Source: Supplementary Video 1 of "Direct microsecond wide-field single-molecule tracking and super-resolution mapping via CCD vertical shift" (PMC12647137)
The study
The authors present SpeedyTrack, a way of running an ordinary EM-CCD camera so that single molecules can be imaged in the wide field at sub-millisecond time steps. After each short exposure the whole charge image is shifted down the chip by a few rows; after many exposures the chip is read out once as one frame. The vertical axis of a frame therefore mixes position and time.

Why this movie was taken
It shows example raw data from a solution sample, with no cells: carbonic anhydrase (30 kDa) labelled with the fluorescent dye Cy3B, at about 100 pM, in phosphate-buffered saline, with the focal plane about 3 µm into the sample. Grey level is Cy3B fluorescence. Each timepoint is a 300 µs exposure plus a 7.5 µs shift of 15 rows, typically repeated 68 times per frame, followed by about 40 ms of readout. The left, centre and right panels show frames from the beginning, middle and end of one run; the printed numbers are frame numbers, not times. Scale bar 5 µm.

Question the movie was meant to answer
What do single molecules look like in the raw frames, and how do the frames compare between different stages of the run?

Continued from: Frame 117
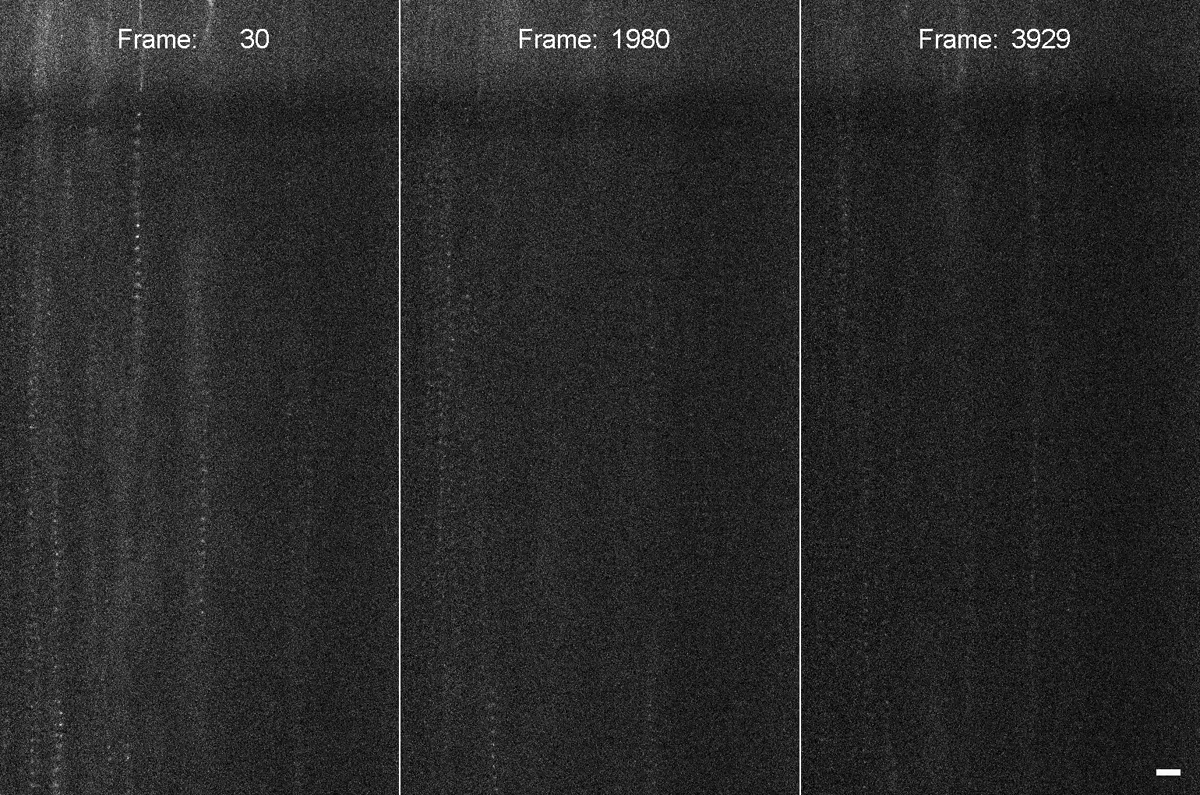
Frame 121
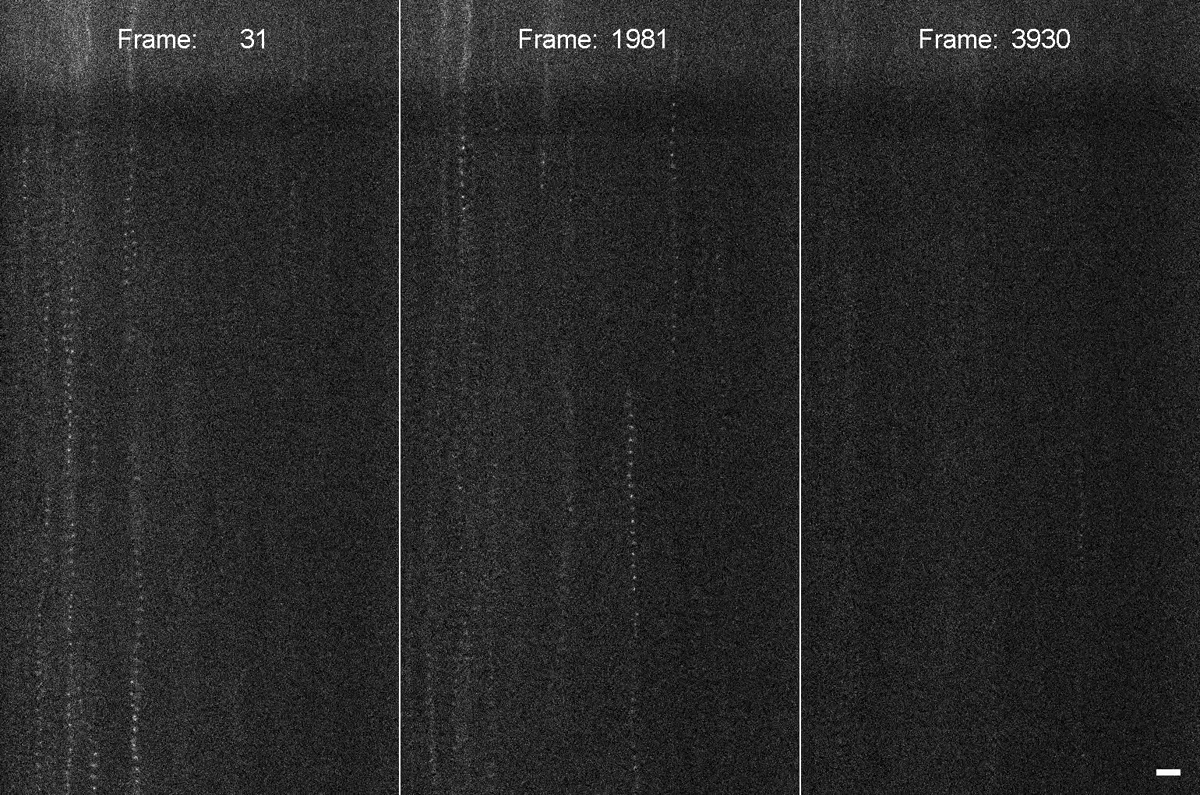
Diffusion refills the focal slice at mid-run: frame 1981 holds several bright strings after the faint 1980, so middle-stage protein has not run out. The late stage does not rebound. Frame 3930 shows little beyond one faint string of about 3 ms, the third sparse late frame in a row, while frame 31 is the most crowded so far. This widens a gap already present in the averages, in which the late stage holds well under half the early number of strings.

In frame 1981 one protein stays visible for about 11 ms, drifting 1-1.5 µm sideways, close to the 1.4 µm expected; its early dots are dim and it then brightens, suggesting gradual entry into focus. Another persists for about 7 ms in the dimmer half of the field.

In frame 31, paired dots alternate along two strings 1-2 µm apart, most simply two proteins in view together. One long string spans about 15 ms with roughly 1 µm of net drift, which could be a single protein or two in succession. A string recurs near a lateral position occupied in frame 30, but a return and a coincidence cannot be separated.

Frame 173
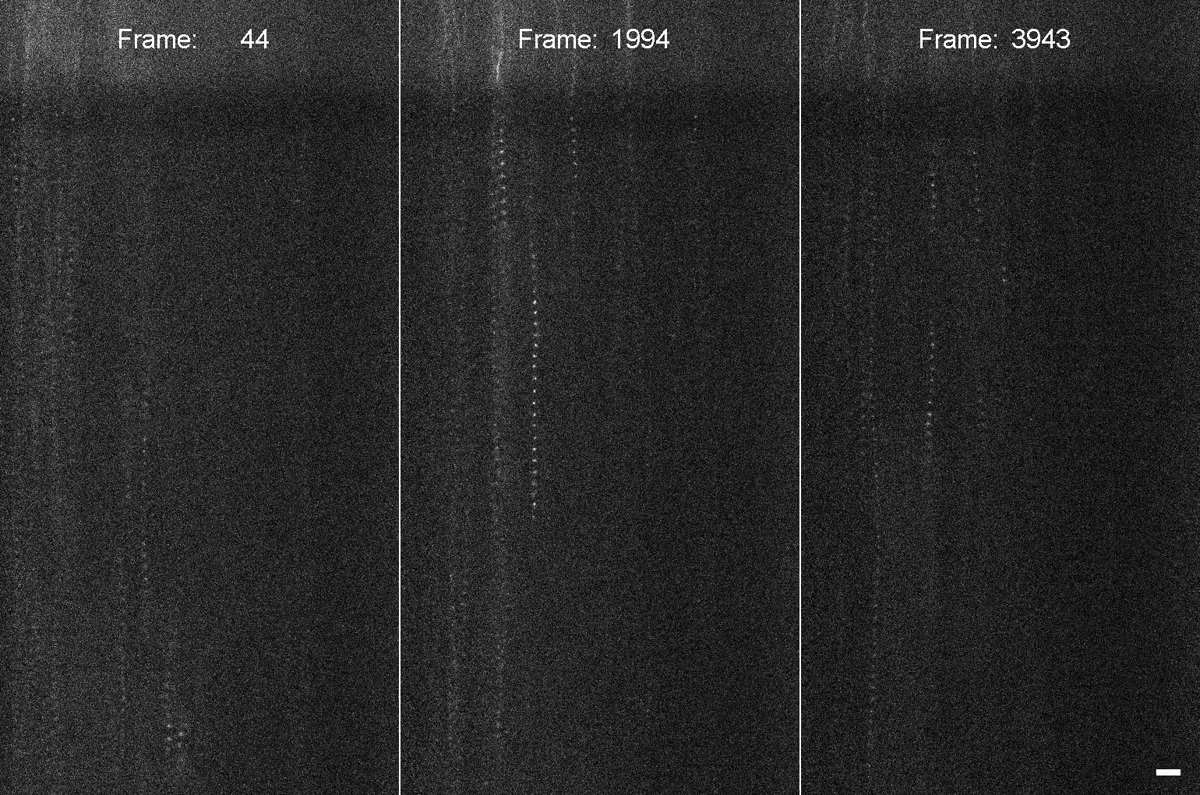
Carbonic anhydrase is still being resupplied by diffusion, and the late stage shows strings again: frames 3934, 3938, 3940 and 3943 all hold distinct ones, although 3932 and 3936 are fainter. Frame 44 is itself sparse. The late stage is therefore not empty, but the recovery is only to its own low average: across frames 32-44 and their counterparts, late frames yield about 40% as many string dots as early ones, and mid-run frames about two thirds. Chance arrivals set the swings around those averages.

In frame 1994 one protein stays sharp for about 20 exposures, near 6 ms, with under 0.5 µm of sideways drift. About 1 µm is typical, so this is low but within the spread for free diffusion; brief retention is a less likely alternative. Its signal begins abruptly at nearly full brightness and fades later, so Cy3B probably turned on there, or the protein crossed the edge of the imaged strip, before drifting out of focus.

In frame 3943 a string fades for 2-3 ms, then resumes in line; defocus, a dark state or a second protein could explain it.

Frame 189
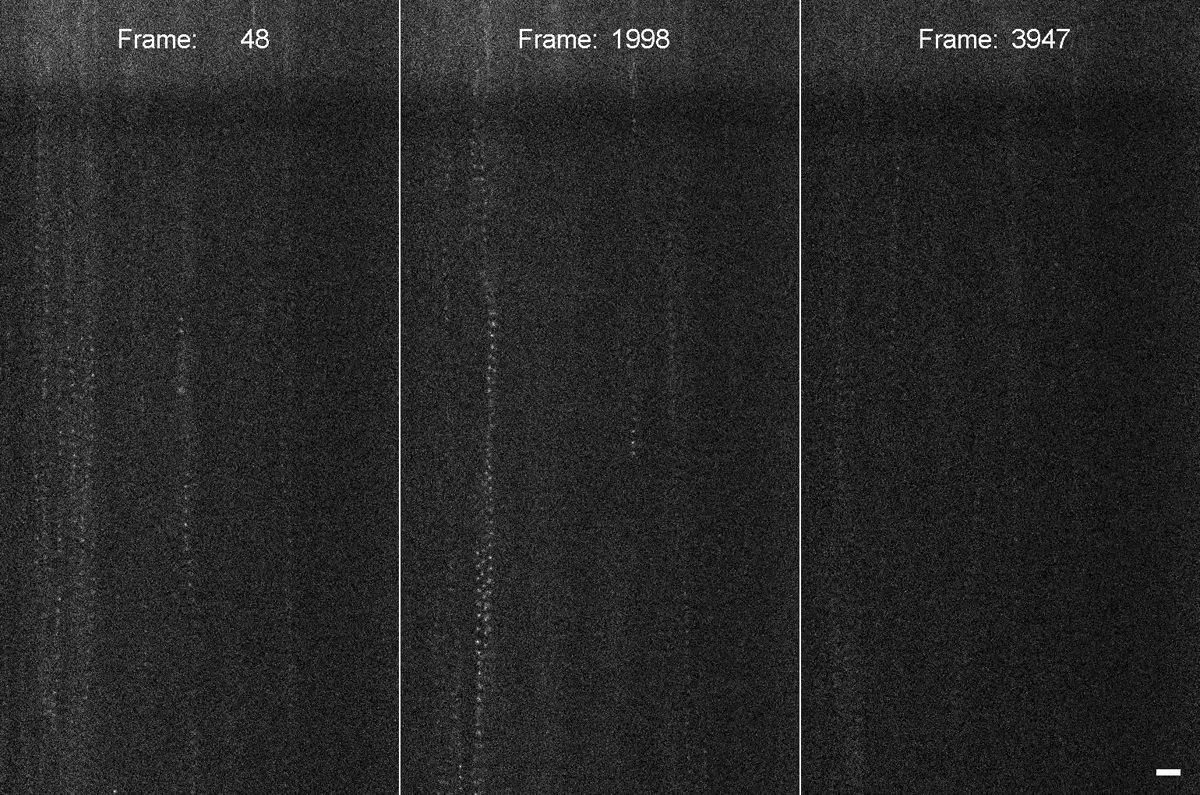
Diffusion continues to renew the proteins in focus, most unevenly late in the run: frames 3944 and 3945 show distinct strings, but 3946 is faint and 3947 has only hazy traces. Frames 45 to 48 are all well occupied by comparison, and so are 1995 to 1998, so the late stage keeps falling short of both earlier ones.

In frame 1998 a string about 13 ms long splits for 2-3 ms into two alternating rows of dots roughly 1.5-2 µm apart. It is therefore probably two carbonic anhydrase molecules that overlapped in time, and joining them into one track would overstate the displacement. Other long strings I read as one protein could hide such handovers.

In frame 48 compact dots widen into haze for about 3 ms, then sharpen about 1 µm to the side, fitting axial escape and return. In frame 45, by contrast, a sharp string breaks for nearly 2 ms and resumes in line without obvious haze, again suggesting a Cy3B dark state.

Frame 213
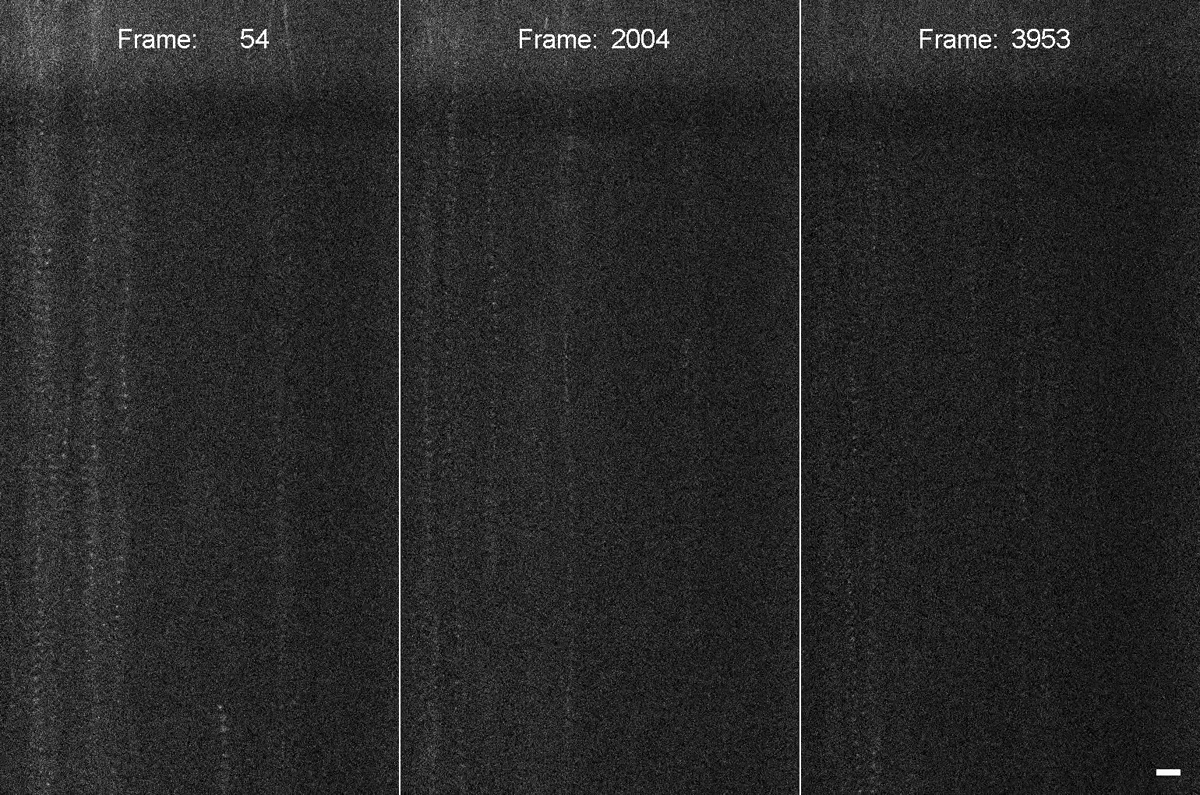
Most proteins still turn over between frames, but mid-run one narrow region may hold the same molecule or neighbours for longer. Strings recur within about 1-2 µm laterally in frames 1998 to 2001, faintly in 1999 and brightly in 2000 and 2001. Free carbonic anhydrase should move about 3 µm along each axis per frame cycle, so brief retention or a slower aggregate is possible. Separate arrivals in the brighter-background half are at least as likely, especially since weaker strings still appear nearby in 2002 to 2004.

The 2001 string lasts roughly 16 ms, with dots in places alternating side to side, so it may contain two overlapping proteins. In frame 51 another string stays visible for about 11 ms, drifting about 1 µm; a second row runs beside it for part of that time, so it too may hold two proteins.

Late in the run, several strings share frame 3951 after the sparse 3950, and 3953 is dim again. Frame 2004 is also faint while 54 is crowded. Single frames swing this widely by chance, yet the late frames of this stretch average about a third of the early ones.

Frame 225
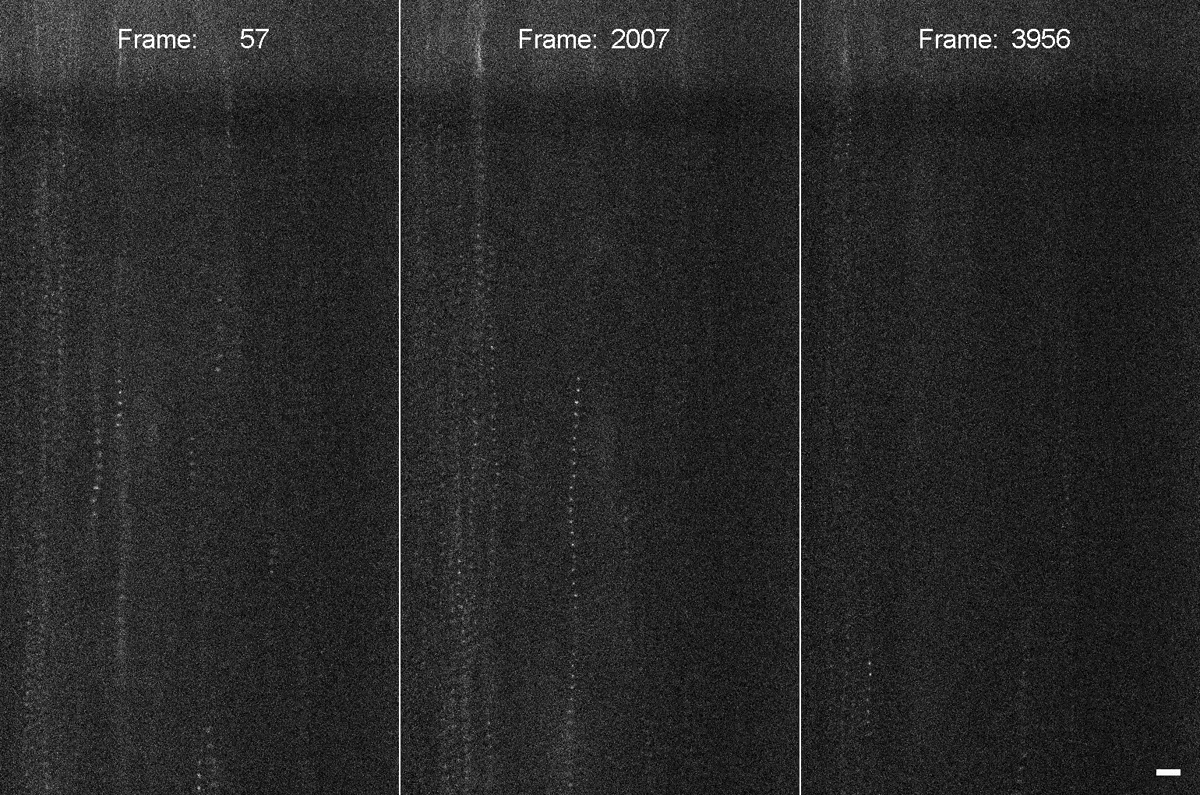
Diffusion keeps replacing the proteins in focus, and frame 2007 catches one staying for at least 10 ms. It wanders nearly 2 µm sideways, somewhat above the 1.4 µm typical of free carbonic anhydrase but well within the spread, so this one is not held at a surface. Its ends differ: the early dots are hazy, fitting passage through the edge of focus, while the last ones are bright and stop abruptly. The protein therefore drifted into focus and then probably bleached or went dark.

In frame 57, a hazy lane of about 6 ms leads in line into five or six compact dots, probably one protein moving axially into focus. Two short strings elsewhere lie about 5 µm apart sideways but only about 2 ms apart, so they are probably two proteins; since height mixes position and time, they may even have been present together.

Frames 3954 to 3956 are all sparse, while their early and mid-run counterparts are not. Three frames alone prove little, but they agree with the low late average seen so far, under half of the early number of strings.

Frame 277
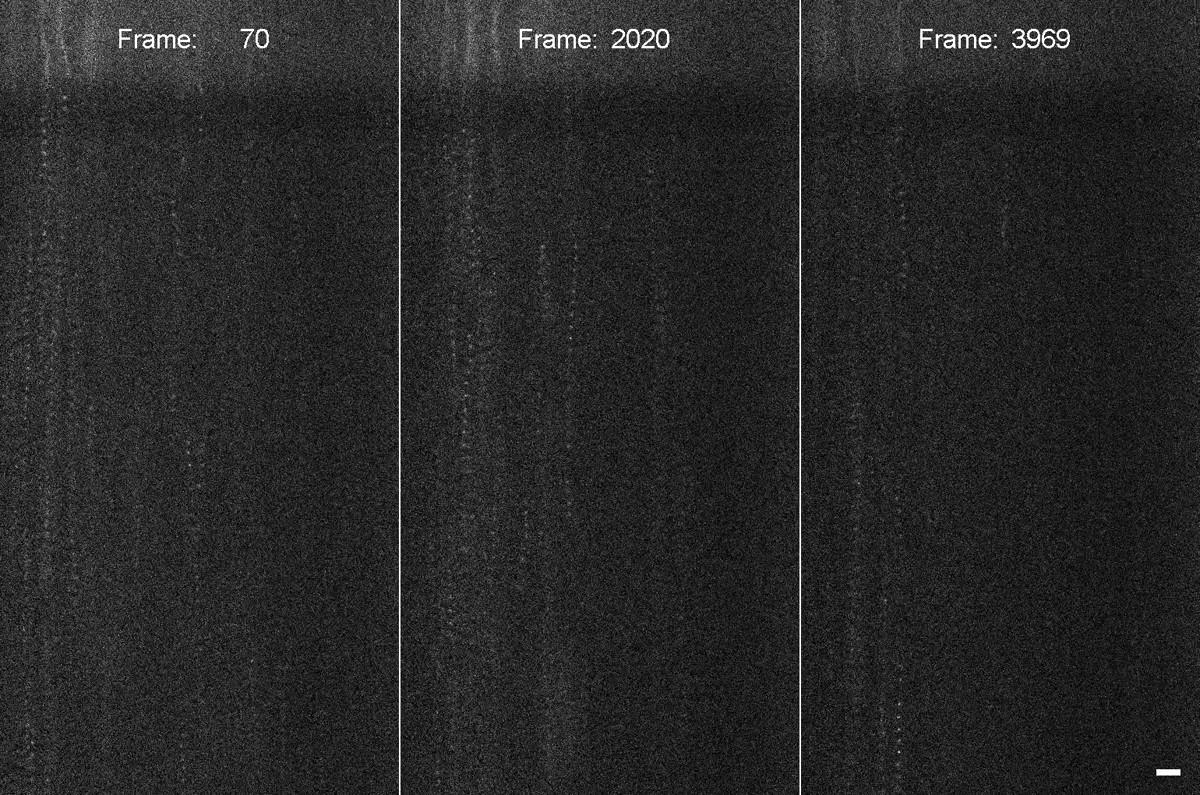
Diffusion has kept exchanging carbonic anhydrase through focus, and distinct late strings return in frames 3958 and 3964 after the sparse 3954 to 3956. The late stage does not recover to the early level, however. Frames 58 to 70 and 2008 to 2020 are mostly well filled, and over this stretch late frames yield only about 30% as many string dots as early ones. Fewer fluorescent proteins in reach is the simplest reading, through adsorption or bleaching.

In frame 63 one protein emerges from haze, brightens to compact dots and then stops rather abruptly, over about 9 ms and with roughly 1 µm of drift. This fits slow entry into best focus. Frame 2017 holds a very bright string of about 4 ms that begins abruptly, more like Cy3B switching on, or entry across the edge of the imaged strip, than gradual focusing.

In frame 67 a short string ends, and another lasting about 6 ms begins roughly 6 ms later and 3 µm to the side. One protein would typically move about 1 µm in that gap, so a second molecule is more likely, though a return cannot be excluded.

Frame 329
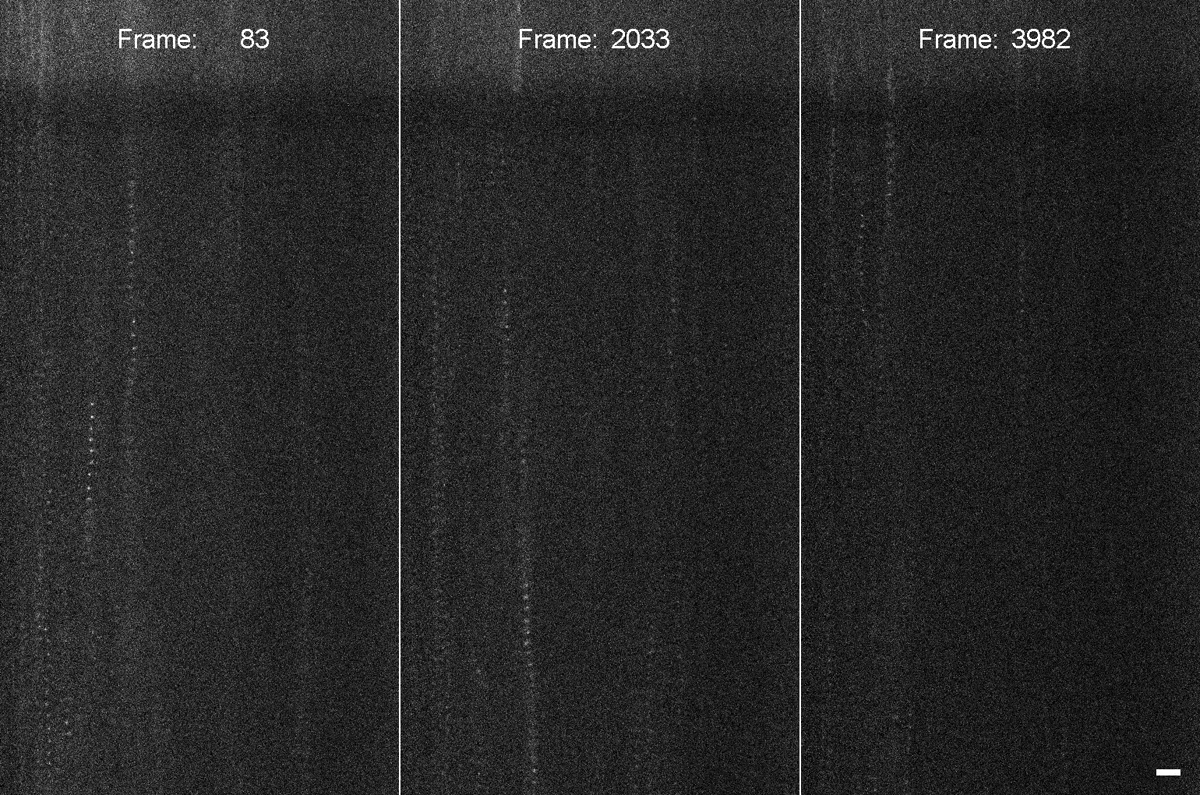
Diffusion keeps renewing the proteins in focus. Late frame 3973 is nearly empty, yet 3975 and 3977 hold clear strings and 3981 is crowded, so proteins still arrive in clusters by chance. Averaged over frames 71-83 and their counterparts, late frames still carry less than half the signal of early or mid-run ones.

In frame 2033 a lane about 12 ms long steps sideways by about 6 µm overall, whereas carbonic anhydrase should typically move about 1.5 µm. Its two parts lie some 3 µm apart and follow each other within about 1-2 ms, so this is probably a handover between two proteins.

In frame 83 one protein emerges from haze, shows about nine compact dots and then stops abruptly, over roughly 4 ms and with 1 µm of drift. The early haze suggests axial entry into focus, while the abrupt bright end suggests bleaching or a dark-state switch of Cy3B.

Frame 3975's string breaks for about 2 ms and resumes in line, fitting a dark state, defocus or a second protein. In frame 2030, bright dots shift sideways by 2-3 µm within 1-2 ms, more than free protein should cover, and some are doubled, so two molecules are likelier than a faster free dye.

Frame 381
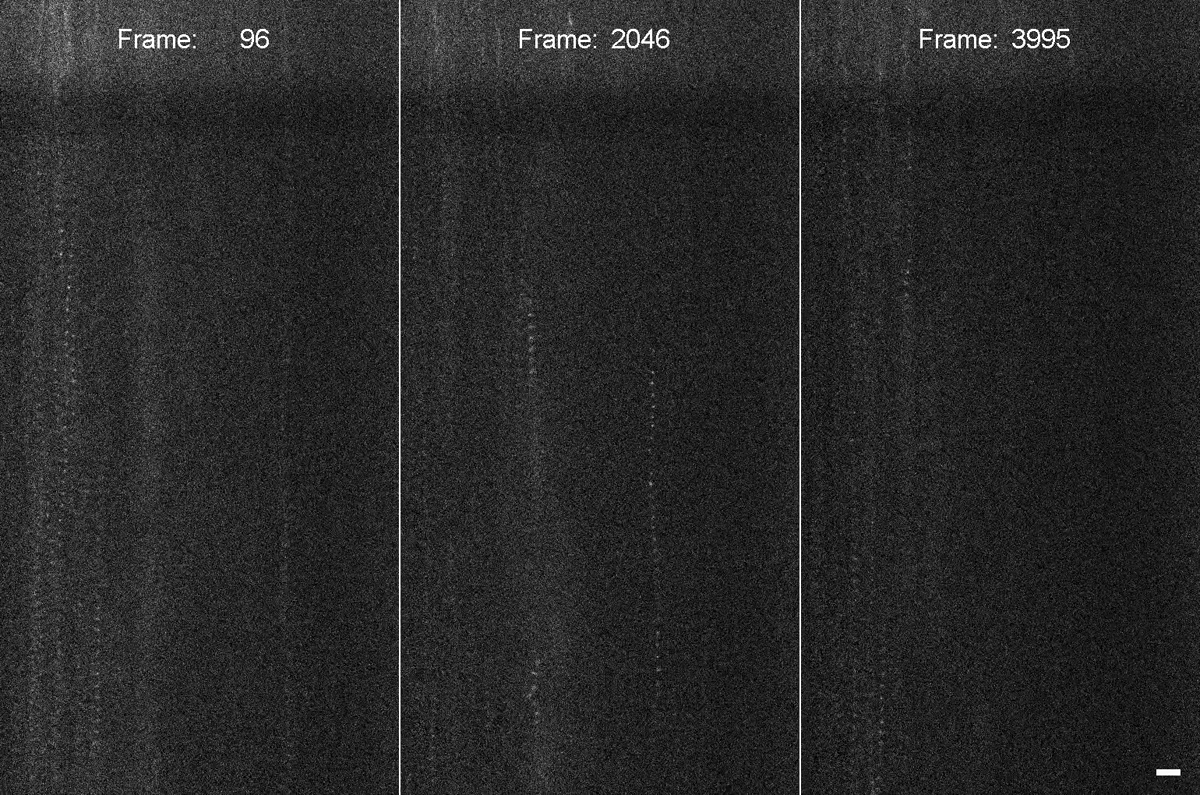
Carbonic anhydrase is still exchanging through focus near the end of the run: frames 3986 and 3990 hold distinct strings, while 3984, 3992 and 3995 are fainter. Frames 85 and 96 differ just as much early on, so chance arrivals explain the frame-to-frame swings. Late frames fill up somewhat in this stretch, to a little over half the early average, so the late shortfall is itself uneven.

In frame 2046 one protein stays visible for roughly 9 ms, drifting about 1.2 µm sideways, close to the 1.3 µm expected of free carbonic anhydrase. In another part of the field, compact dots dissolve into broad haze for 6-7 ms, then sharpen almost in line. This probably shows one protein leaving focus and returning, although a second molecule could account for the return. Frame 96 has a wide, faint lane that never sharpens, probably a protein well away from the focal plane.

In frame 85 a string disappears for about 3.5 ms and resumes in line without clear haze, again suggesting a Cy3B dark state. A second string a few micrometres away overlaps it in time, so that is a separate protein.

